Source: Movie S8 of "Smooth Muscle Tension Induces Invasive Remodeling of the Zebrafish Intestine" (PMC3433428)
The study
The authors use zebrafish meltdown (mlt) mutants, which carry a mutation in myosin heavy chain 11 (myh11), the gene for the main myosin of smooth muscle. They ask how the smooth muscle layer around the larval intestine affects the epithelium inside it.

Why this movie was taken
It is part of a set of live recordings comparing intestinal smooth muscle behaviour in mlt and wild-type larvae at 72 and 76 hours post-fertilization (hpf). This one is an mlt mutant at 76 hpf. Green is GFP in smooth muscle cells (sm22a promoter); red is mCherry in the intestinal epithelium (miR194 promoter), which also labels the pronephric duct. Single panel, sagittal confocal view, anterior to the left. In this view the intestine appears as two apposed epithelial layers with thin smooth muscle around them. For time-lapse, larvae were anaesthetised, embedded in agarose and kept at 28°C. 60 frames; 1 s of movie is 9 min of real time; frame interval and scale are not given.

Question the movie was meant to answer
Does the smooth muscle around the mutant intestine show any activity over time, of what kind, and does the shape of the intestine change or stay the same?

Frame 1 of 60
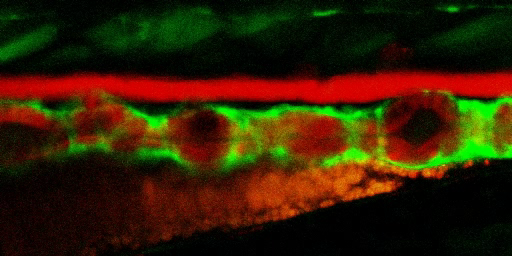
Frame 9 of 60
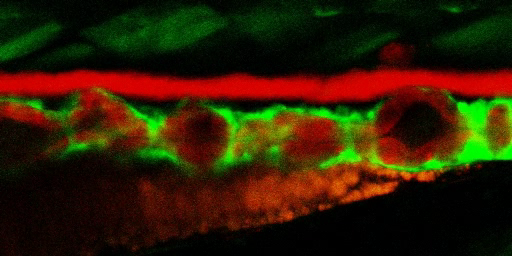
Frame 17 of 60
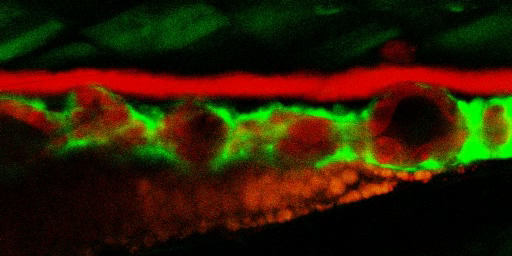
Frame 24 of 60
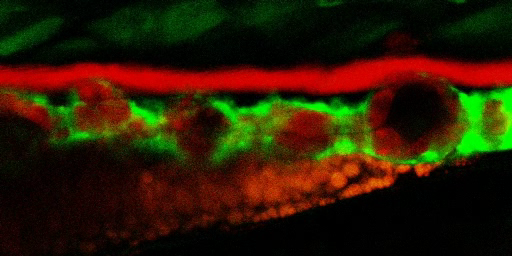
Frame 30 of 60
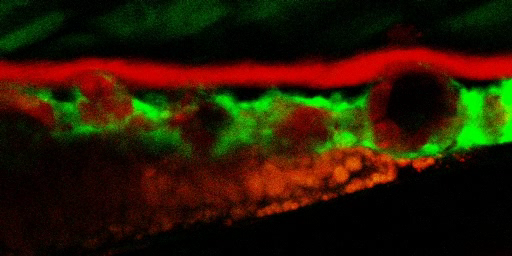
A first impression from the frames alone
Cyst-like swelling precedes neck tightening: the lumen inflates while the neck only shortens along the gut. In the frames, the lumen widens most between frames 1 and 17 and nearly stops by frame 30. Over the early period the neck shortens along the gut at nearly constant diameter, and it thins slightly only after frame 24. If a tightening ring were pumping fluid into the bulge, narrowing should come first. Inference: the early drive may be axial muscle tension, squeezing elsewhere, or epithelial secretion into a closed compartment. Tonic contraction would then set where swelling occurs rather than power it.

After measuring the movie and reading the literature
Gut lumen swells as its neck pinches shut
In one zebrafish mutant larva whose gut muscle will not relax, one gut segment swells in the same period in which the gut lining inside the neighbouring muscular neck disappears from the imaged plane, so the apparent 'swelling first, tightening later' rests on measuring only the outside of that neck.

The tests that would settle this, lumen volume with a dye, neck shape in 3D, and blocking contraction or secretion, cannot be run on this movie. What follows is one cyst in one plane of one larva.

In the meltdown mutant the gut muscle contracts slowly and does not relax. The first reader saw one segment swell while the neck on its tailward side kept its width, and concluded that swelling comes before tightening.

The swelling is real. The lumen section doubles from 935 to 1858 square pixels over frames 1-17 and reaches 2364 at frame 30. Trunk and yolk landmarks stay stable over frames 1-17, so a focus shift is unlikely to be the main cause. Growth does not nearly stop by frame 30; it peaks near frame 38 and then falls, across a gain and position jump.

The neck's outer width is indeed flat, about 58 pixels, to about frame 24, and the neck shortens from 26 to 17 pixels. But outer width misses what happens inside. The epithelium in the neck is 28 pixels tall at frame 1, 14 at frame 13 and 5-10 by frames 15-18; at a stricter threshold it is gone by frame 15. Lumen area and core brightness both reach half their change at frame 13.

Some measurements go the other way. The lumen reaches 20% of its change at frame 6, core brightness only at frame 9, so a short lumen lead is possible. Of four sites, two narrow on the outside by frame 17 and two do not. The core's thinnest point shifts along the gut. In Movie S5, another mutant, a lumen opens before closing at the same place. The order of events could be tested in none of the five other movies opened.

So closure and swelling overlap in this larva (0.7), and the argument that tightening only follows swelling fails. That the muscle ring closes inward is inferred; that contraction powers the swelling is untested (0.4), and secretion remains possible.

The source paper reports tonic contraction in this movie and later cysts needing sustained contraction. Its Fig. 6D-F brackets narrowing, including at the cyst's headward neck, but crops away the cyst. A later paper from the group, PMC4892660, describes obstructing cysts and contraction that shortens the gut. What is left as new is only the overlap in time of lumen filling and inner neck closure, a small addition to a known phenotype.

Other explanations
1. Swelling precedes tightening (first reader). For: flat outer width to about frame 24; a lumen lead of about 3 frames at the 20% level; S5. Against: core height is already falling by frames 3-5, and is zero at the 50% threshold by frame 15, well before the outer width changes. Likelihood of tightening starting only after the swelling is mostly done: 0.05; of a short lumen lead of a few frames: 0.3.
2. Epithelial secretion into a closed compartment. For: no visible reservoir of fluid empties; early lumen lead. Against: nothing measured on secretion; the paper ties cysts to sustained contraction. Likelihood 0.35; compatible with neck closure.
3. Section shift towards the cyst's equator. For: late drift, changing texture, frame 30/31 jump. Against: landmarks stable over frames 1-17 while area doubles. Likelihood as main cause to frame 17: 0.1; as part cause after about frame 24: 0.5.
4. Axial muscle pull as sole drive. For: posterior bulge moves about 12 px headward against 3 px of trunk drift. Against: circular contraction elsewhere could do this; no longitudinal muscle identified. Likelihood 0.1.

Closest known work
Nearest opened: PMC3433428 (source): same movie, tonic contraction, later cysts that need sustained contraction. PMC4892660 (opened): same mutant; tonic contraction, large obstructing posterior cysts, constitutive contraction that shortens the gut; cysts attributed to invasive cells that do not detach. Left as new: only that, in one larva, lumen growth and loss of the neck's epithelial core overlap in time. Not opened: Wallace et al. 2005 (seen as a reference in PMC4892660; title describes cystic expansion in this mutant), so prior timing data there cannot be excluded; PMC9534488 and PMC4728361 (openings), CFTR-linked filling in other systems; PMC13578819 (opening), contraction-driven flow opening a vas deferens segment.

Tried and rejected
Half-level threshold segmentation of the lumen was rejected because it swallowed a dim wall cell early and understated growth (2122 to 2712 px2); the polar edge path tracked the visible lumen better. Relative-threshold neck widths broke where the ring splits and were replaced by widths tracked with a landmark and bleaching-scaled thresholds. Frames after 30 were not used for timing. Claim of a strict tie between closure and swelling was dropped on the 20% times. Searches for neck closure against cyst inflation found no matching report; abstracts and titles only.

